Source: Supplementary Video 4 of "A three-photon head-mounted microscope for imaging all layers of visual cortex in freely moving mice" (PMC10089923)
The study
The authors build a miniature (about 2 g) three-photon microscope with a remote focus drive, carried on a mouse's head, and test it for recording calcium signals from neurons in cortical layers 4 and 6 while the animal roams a linear track (96.0 × 9.7 cm).

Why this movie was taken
It gives examples of unprocessed imaging data alongside behaviour. The mice come from a cross of Scnn1a-Cre (layer 4) and Ntsr1-Cre (layer 6) lines; a virus makes Cre-expressing neurons in visual cortex produce the calcium indicator jGCaMP7f (green, brighter when calcium rises). Left: raw fluorescence. Right: visible-light overhead camera view of the mouse on the track, with a bar for velocity (0 to 25 cm/s). Upper row: layer 6, laser power 27 mW. Lower row: layer 4, 18 mW. The rows are two different sessions with two different animals. Extended z-range optics; field of view up to 300 × 300 µm; imaging acquired at 10.6 frames per second and shown in real time. No scale bar or clock is visible in the frames supplied.

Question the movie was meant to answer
What do raw images of layer 6 and layer 4 neurons look like, and how steady are they, while the mouse carries the microscope and behaves freely?

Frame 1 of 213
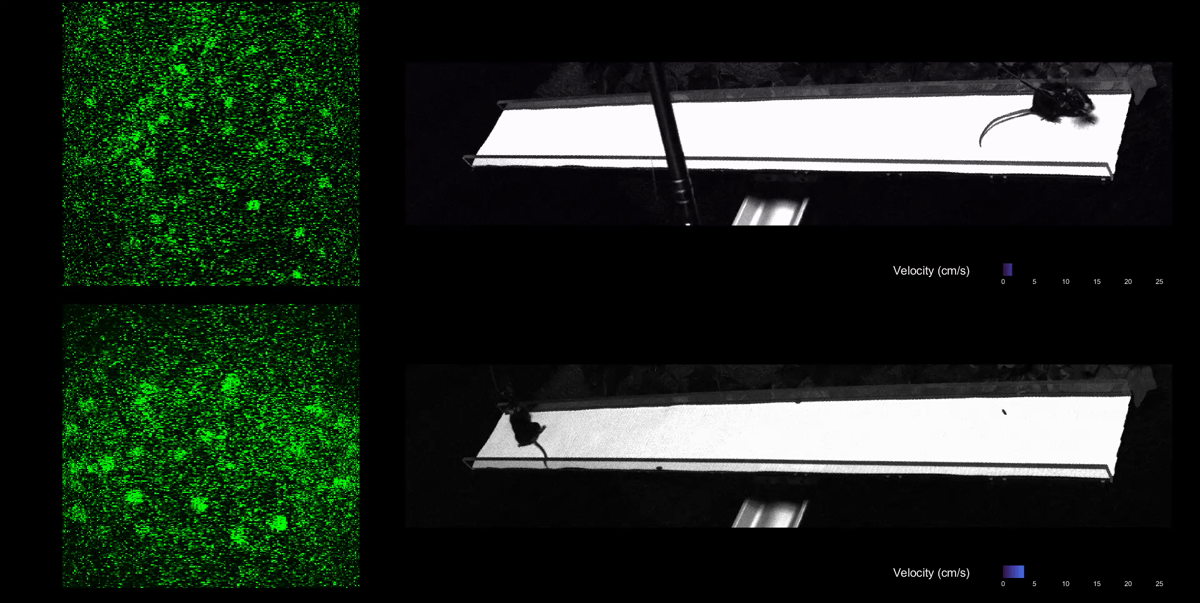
Two populations of excitatory neurons in mouse visual cortex are being watched while their owners move freely. Layer 4 neurons, marked by Scnn1a-Cre, are a main target of visual input from the thalamus. Layer 6 Ntsr1-Cre neurons mostly project back to the thalamus and, from other work, also adjust the gain of the layers above. When a neuron fires, calcium enters through voltage-gated channels and binds jGCaMP7f, which brightens within tens of milliseconds and fades over hundreds, so a burst of spikes should appear as a flash of the cell body. Locomotion and arousal are known to alter visual cortical activity, and running also shakes the brain against the skull; the movie tests whether the same cells stay in view through both.

Both animals are now near opposite ends of their tracks and barely moving, at roughly 1–2 cm/s for the layer 6 mouse and 3–4 cm/s for the layer 4 mouse. Scattered cell bodies stand out in each layer, compact in layer 6 and apparently broader in layer 4, though without a scale bar their sizes cannot be compared safely. The brightest may be active or simply rich in indicator; one photon-starved frame cannot tell.

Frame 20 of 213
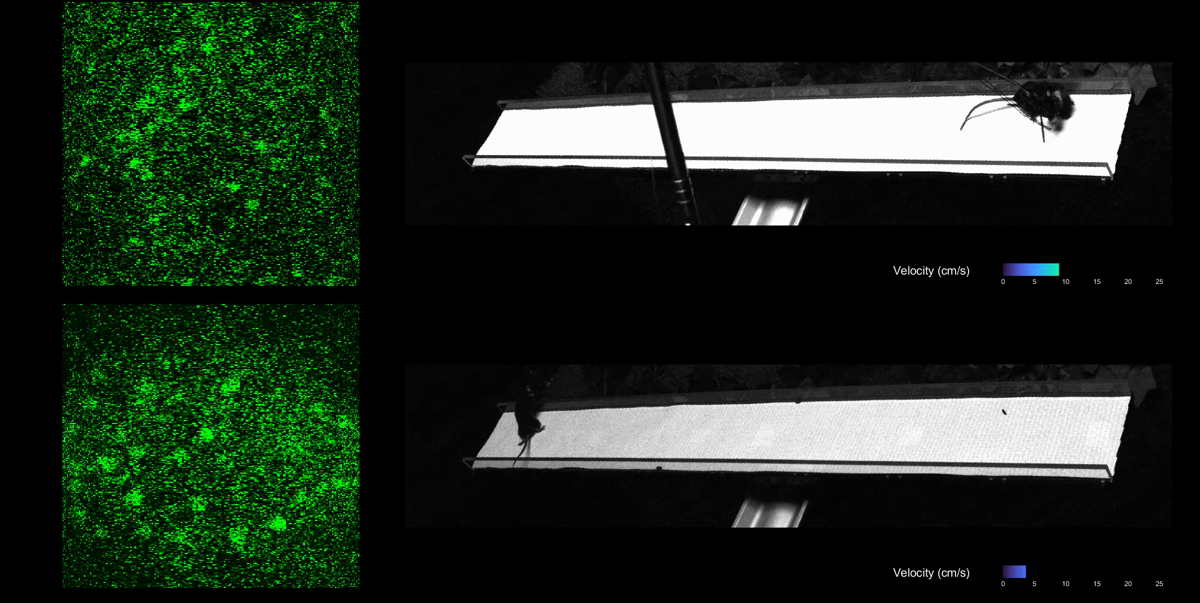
Both mice are shifting posture rather than travelling, and recognisable neurons hold their places. Over about 1.8 s, the layer 6 mouse sits still and then turns its head and forebody toward the near edge of the track. Its speed reading jumps to about 8 cm/s, drops to 2, then reaches 9, as expected of brief reorienting movements rather than a run. The layer 4 mouse makes a smaller movement early on, also near 8 cm/s, and settles to around 4.

In layer 4, the same cell bodies recur in the same arrangement. One near the middle of the field becomes about a quarter brighter, probably from calcium entering during spiking, while a neighbour below it dims. In layer 6, two close neighbours below and right of the middle part company: the upper one brightens by about half and the lower one fades by over a third, both starting before the turn. A shift of focus would be expected to move such neighbours together, so separate calcium changes are likelier, and their early start means the turn need not have caused them.

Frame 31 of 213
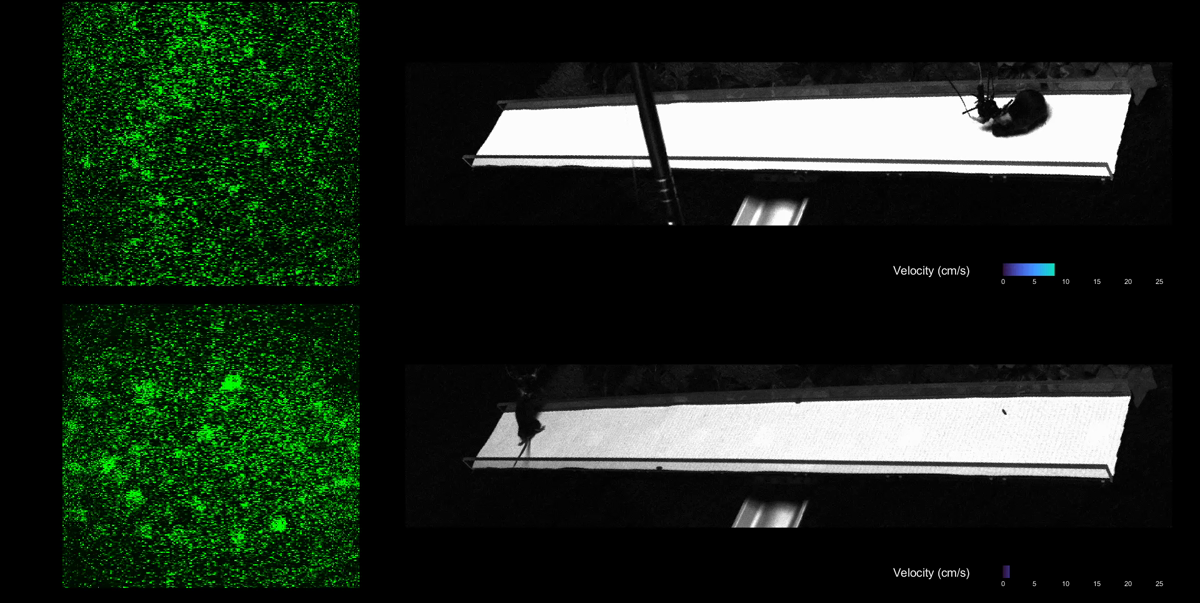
One layer 4 neuron gives the clearest sign so far of a calcium transient. The cell above the middle of the field brightens by about a third within roughly half a second and then stays bright, while the middle cell and the bright cell at the lower right hold roughly steady. All keep their positions, and the mouse is nearly still, slowing to about 1 cm/s. A focus shift would be expected to change neighbours together, so a burst of spikes filling this one cell with calcium is the likelier cause. What drove it, visual input or internal state, cannot be told.

The layer 6 mouse swings its head and forebody round until it faces along the track, its speed fluctuating between about 3 and 10 cm/s. Its neurons do not share one response to the turn. A cell near the top of the field and one below the cluster on the left each roughly double in brightness, while a cell near the bottom margin fades by about half, and the average across cells hardly changes. Spiking in a few cells, perhaps recruited by the sweeping view, explains this mixture better than a common focus shift, although tilt could add to it.

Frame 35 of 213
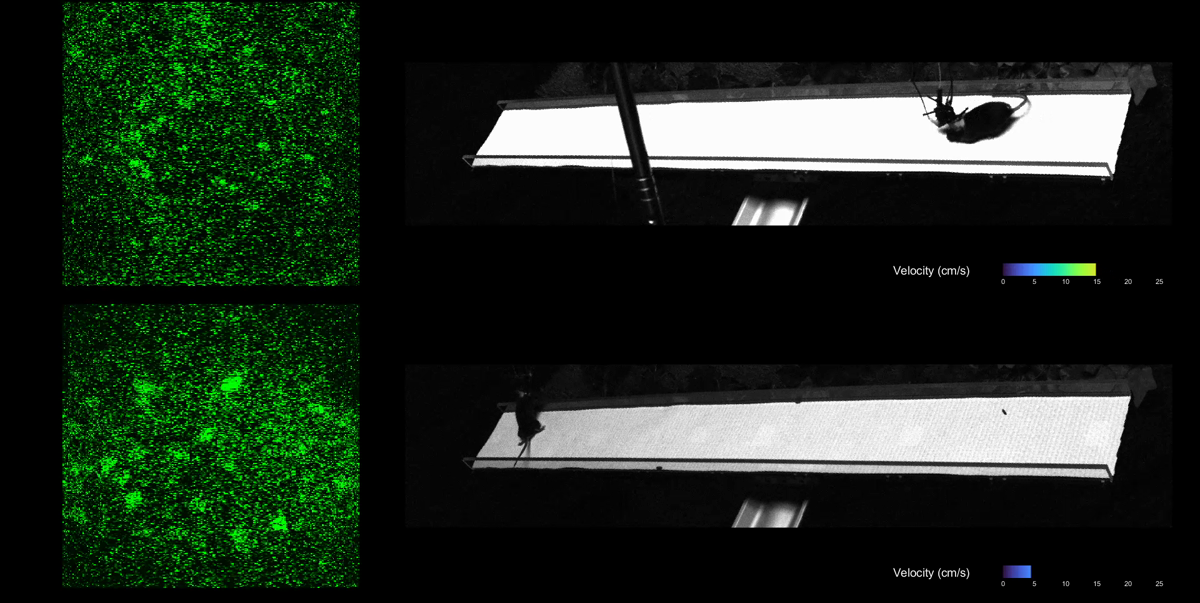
The layer 6 mouse goes from turning to walking in about 0.4 s. Its curled body straightens and its tail trails out behind as it pushes forward along the track, while its speed jumps from 8 to about 17–18 cm/s, then reads 12–15. From other work, the onset of locomotion comes with arousal and neuromodulator release that change firing in visual cortex, but jGCaMP7f would barely have begun to report such a change. The layer 6 cells show no clear shared rise. A cluster left of the middle and a cell to its right recur in nearly the same places, so the brain has not slid noticeably sideways under the microscope at this first acceleration.

In layer 4, the cell above the middle stays bright throughout, which fits continued spiking or slow calcium clearance after the burst. Its neighbours vary mostly within frame-to-frame noise. That mouse hardly moves, reaching only 4–5 cm/s, so locomotion is not needed to sustain this cell's signal.

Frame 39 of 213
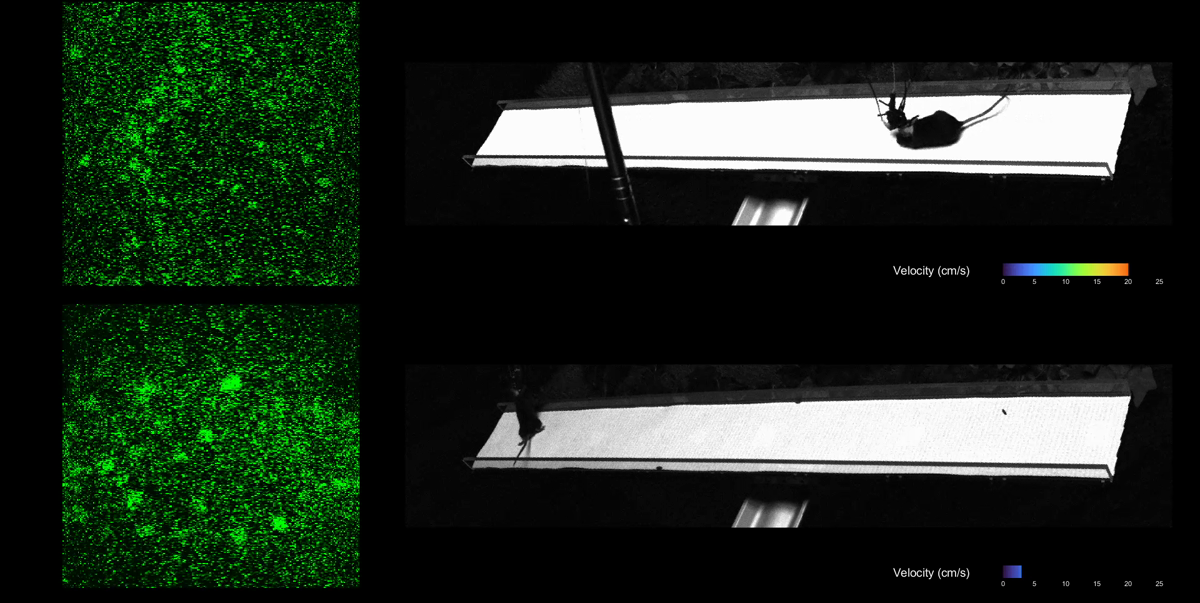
The layer 6 mouse is now walking steadily. Over about 0.4 s its body advances along the track with the tail stretched behind, and its speed reads 15, 20, about 14 and 20 cm/s again. Propulsive pushes within each stride could produce this fluctuation, although a few samples cannot separate gait from tracking noise. Its neurons show no shared brightening; if anything, the average over cells is slightly lower than at the start of the walk. Cells on both sides of the field recur in place despite heavy flicker, so the brain shifts little sideways during these strides.

In layer 4, the middle cell dims by about a fifth while the cell above it remains bright, about 0.8 s after it was first seen elevated, as their owner slows from 4–5 to about 3 cm/s. jGCaMP7f fades with a half-time near 0.3 s after firing stops (PMC10060165), so the persistent cell is probably still spiking, while the middle cell probably fires less. Both stay in register, and their divergence again favours changes in each cell's calcium over a common shift of the tissue.

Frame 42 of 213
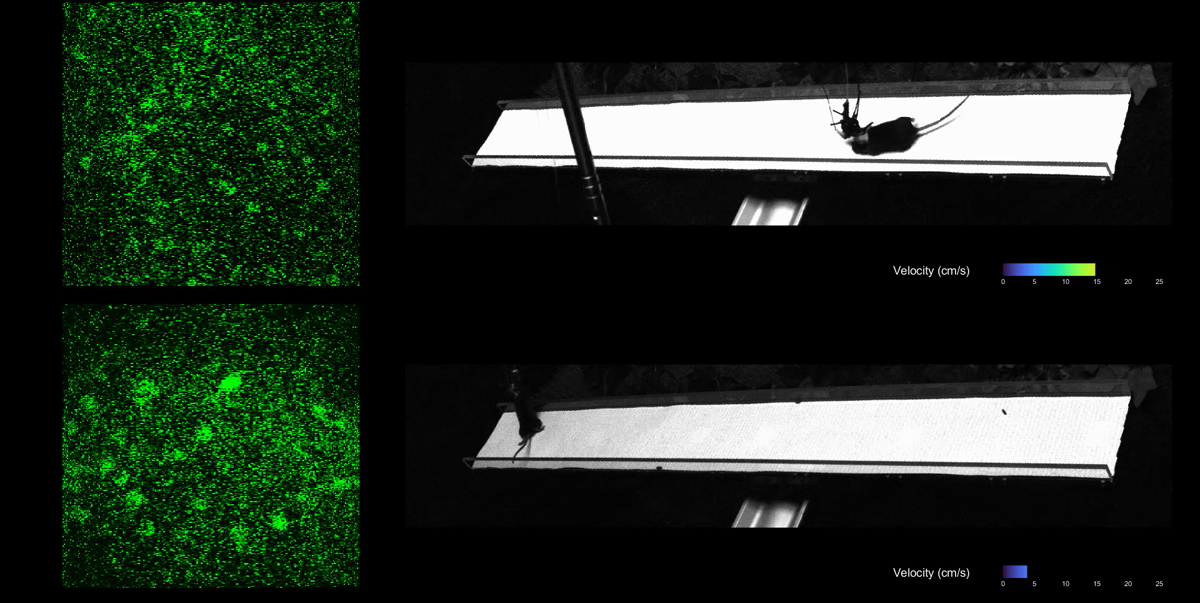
The layer 6 mouse keeps walking but eases off over about 0.3 s, from 20 to 15 cm/s, while its body and tail carry on along the track. This could be one phase of a stride or the start of slowing. Its neurons still show no shared rise about 0.9 s after it set off, long enough for jGCaMP7f to report strong, widespread firing. Several cells of the left cluster are instead dimmer than when the walk began, yet all stay in place, so sideways slip does not explain it. Reduced firing or a small axial shift of the brain could.

In layer 4, the cell above the middle stays bright, at least as strong as before, now about 1 s after it was first seen elevated. This lack of decay further supports renewed spiking. The lower-right cell dips briefly, too short to interpret, and the other neighbours hold position while their owner barely moves, at 3–6 cm/s.

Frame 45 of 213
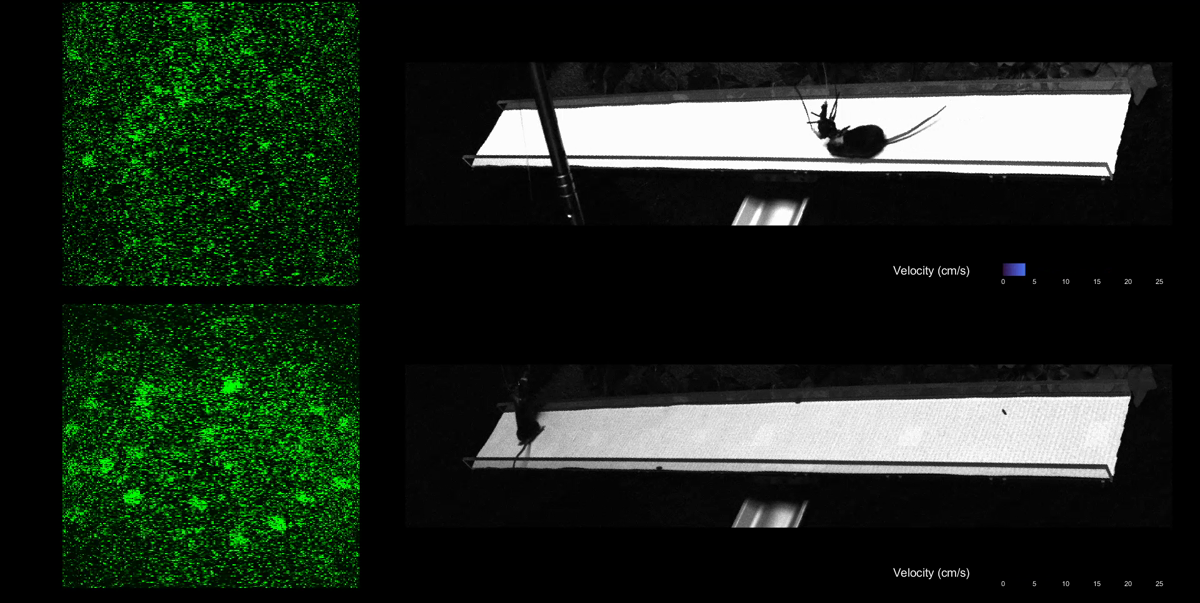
The layer 6 mouse is braking, so the slowing noted earlier was the start of a stop rather than a phase of the stride. Over about 0.3 s its speed falls from 15 to 6–7 and then 3–4 cm/s, and its stretched body becomes compact as the hindquarters close up behind the forebody, ending a walk of roughly 24 cm. Its neurons stay in place but are now dimmer as a group, by roughly 15% on average over the walk and braking compared with the turn before them. The fall builds over about a second rather than jumping with the first stride. Lower firing during locomotion, a small lasting change of focus, or more blood absorbing the light could each do this; nothing here separates them.

In layer 4, the cell above the middle stays bright, perhaps slightly less so at the end, too briefly to call a decline. A cell at the lower left looks stronger, possibly a beginning calcium rise, but flicker could explain it. Its owner's speed reads 4, 7, 9–10 and then 0 cm/s with almost no displacement, so this reflects small postural movement or tracking noise, not locomotion.

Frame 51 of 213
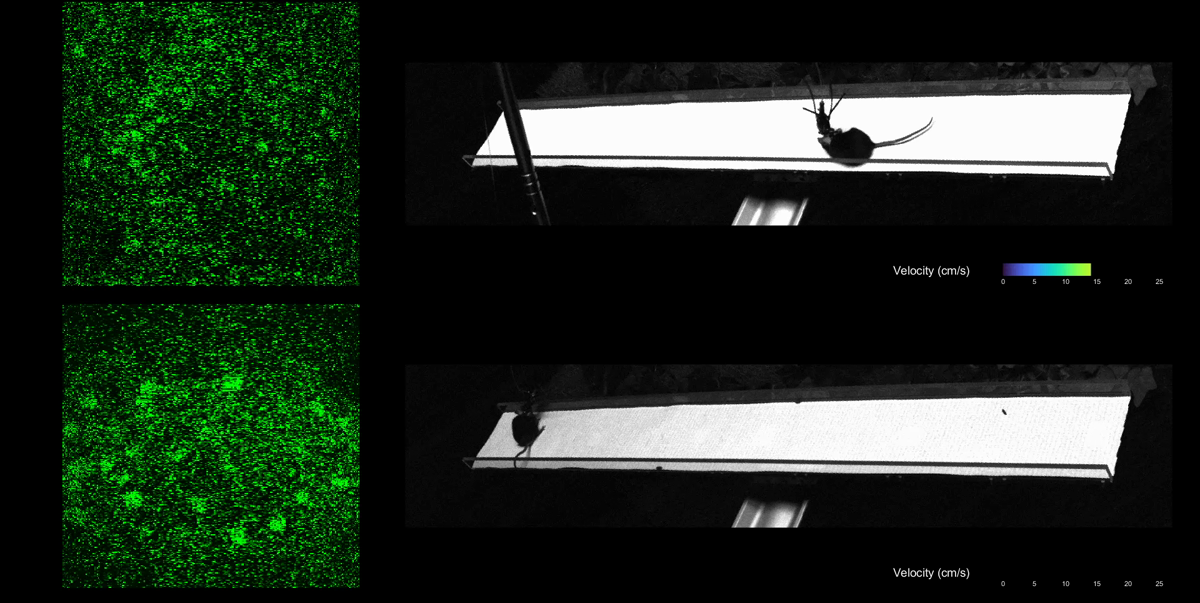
The layer 6 mouse completes its stop and then starts moving again. For about 0.4 s it stands with its forebody turned toward the far edge, reading 1–4 cm/s. In the last 0.2 s its speed climbs to about 8 and then 14 cm/s, yet its body has hardly advanced, so this may be a reorienting movement rather than a renewed walk. Its neurons as a group remain about as dim as during braking and keep their earlier places. A pause this short, close to one half-decay of the indicator, leaves open whether they will recover with rest.

The layer 4 mouse stays put, reading 0 cm/s while its body draws in slightly. Its cell above the middle remains on its plateau. The lower-right cell recovers from its brief dip, while the middle cell stays dim. The lower-left cell shows no sustained rise, so its earlier brightening was probably flicker. These cells keep their positions and follow separate courses in an animal that is not travelling.

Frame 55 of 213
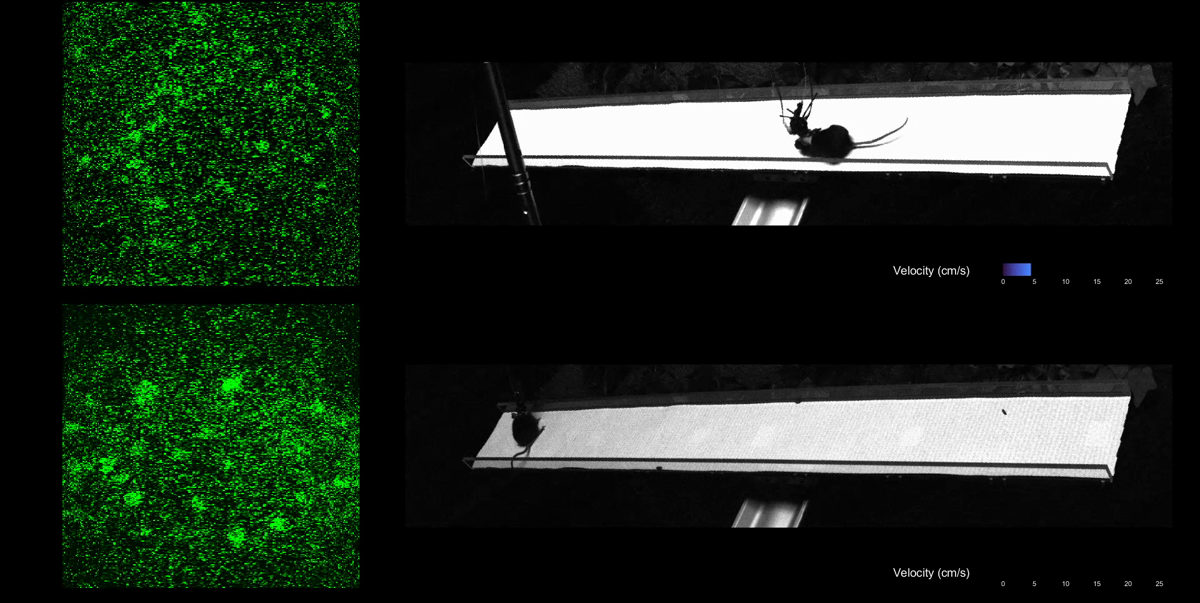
The layer 6 mouse takes a short step and checks itself, so its burst of speed was a brief advance rather than a sustained walk or a turn on the spot. Over about 0.4 s its body shifts a few centimetres along the track while its head stays turned toward the far edge, and its speed falls from 14 to 9, then 3–5 cm/s. The layer 6 cells recur in their earlier places, so this stop-start movement again causes little sideways brain slip. No shared brightening follows, but the cell below the left cluster is now more than twice as bright as when the animal braked, while its neighbours are little changed. That selectivity suggests a calcium rise in this cell.

In layer 4, the cell above the middle is still bright. Its persistence, about 2.3 s after it was first seen elevated, fits continued spiking while its owner stands still at 0 cm/s. Its neighbours hold position, with no sustained change.

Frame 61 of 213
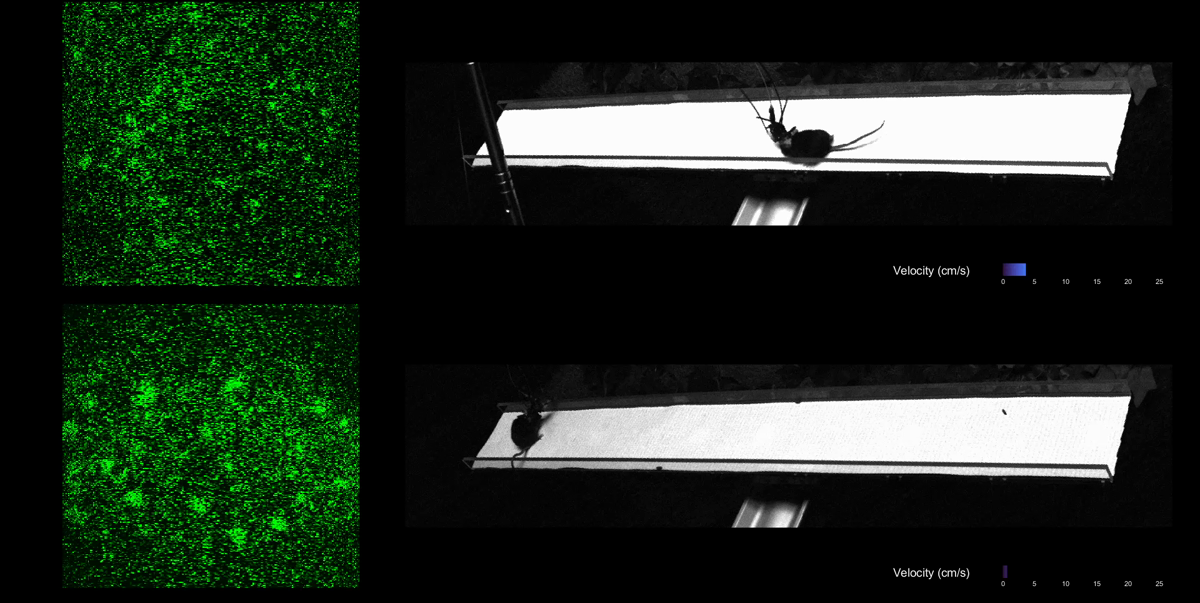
The layer 6 mouse makes another stop-start step: over about 0.6 s its speed rises from 4–5 to 12 cm/s, then falls back to about 4. Its body advances only a few centimetres, and its head stays angled toward the far edge, swinging slightly toward the direction of travel. Such hesitant advances may reflect exploration. Its layer 6 neurons show no shared brightening at the speed peak, and the left cluster holds its place and its brightness. The cell below that cluster stays elevated through the step, as expected if it keeps firing.

In layer 4, the cell above the middle has eased a little from its earlier peak but remains one of the brightest, so its spiking may be starting to wane. The middle cell stays dim. Its neighbours stay in register as the mouse shifts its forebody slightly, with one brief reading near 5 cm/s and otherwise almost none. Differences between individual cells are thus visible in both layers, whether or not the animal is travelling.

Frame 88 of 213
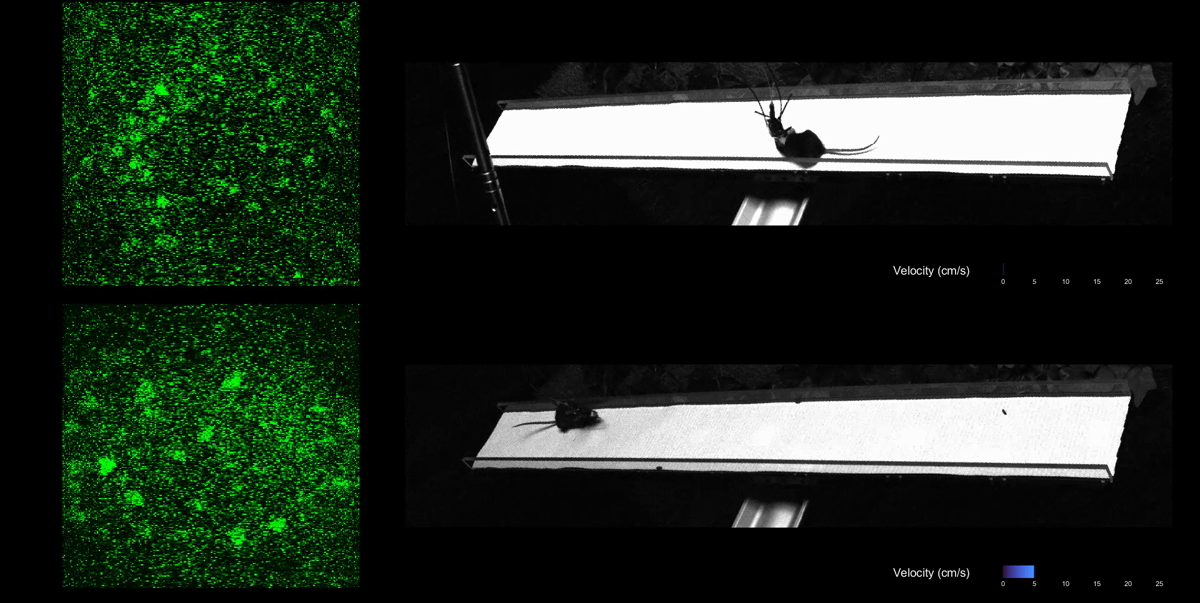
Single neurons now light up in both layers, and most clearly in layer 6 while its owner stands still. The layer 6 mouse finishes its step at about 7–8 cm/s and then stays at 0–2, its head toward the far edge. From about 0.6 s into this pause, the cell at the upper end of the left cluster brightens nearly threefold within about a second and stays bright; another toward the top roughly doubles, and two lower cells also rise. The cell right of the middle and the left-edge cell fade over the same time, and some cells within the cluster hardly change. A steadier focal plane may help the group, but so selective a change points to calcium entering spiking cells. It needs no travel.

The layer 4 mouse turns from the far edge to face along the track, its speed peaking near 10 cm/s and then varying between 2 and 8 as it creeps forward about 7 cm. A lower-left cell brightens steadily in the last second and the middle cell recovers, while the cell below the middle fades and the lower-right pair changes little. Changing visual input during the turn could recruit such a subset. The cell above the middle is still bright over 5 s after it was first seen elevated, so high indicator content may contribute alongside continued spiking.

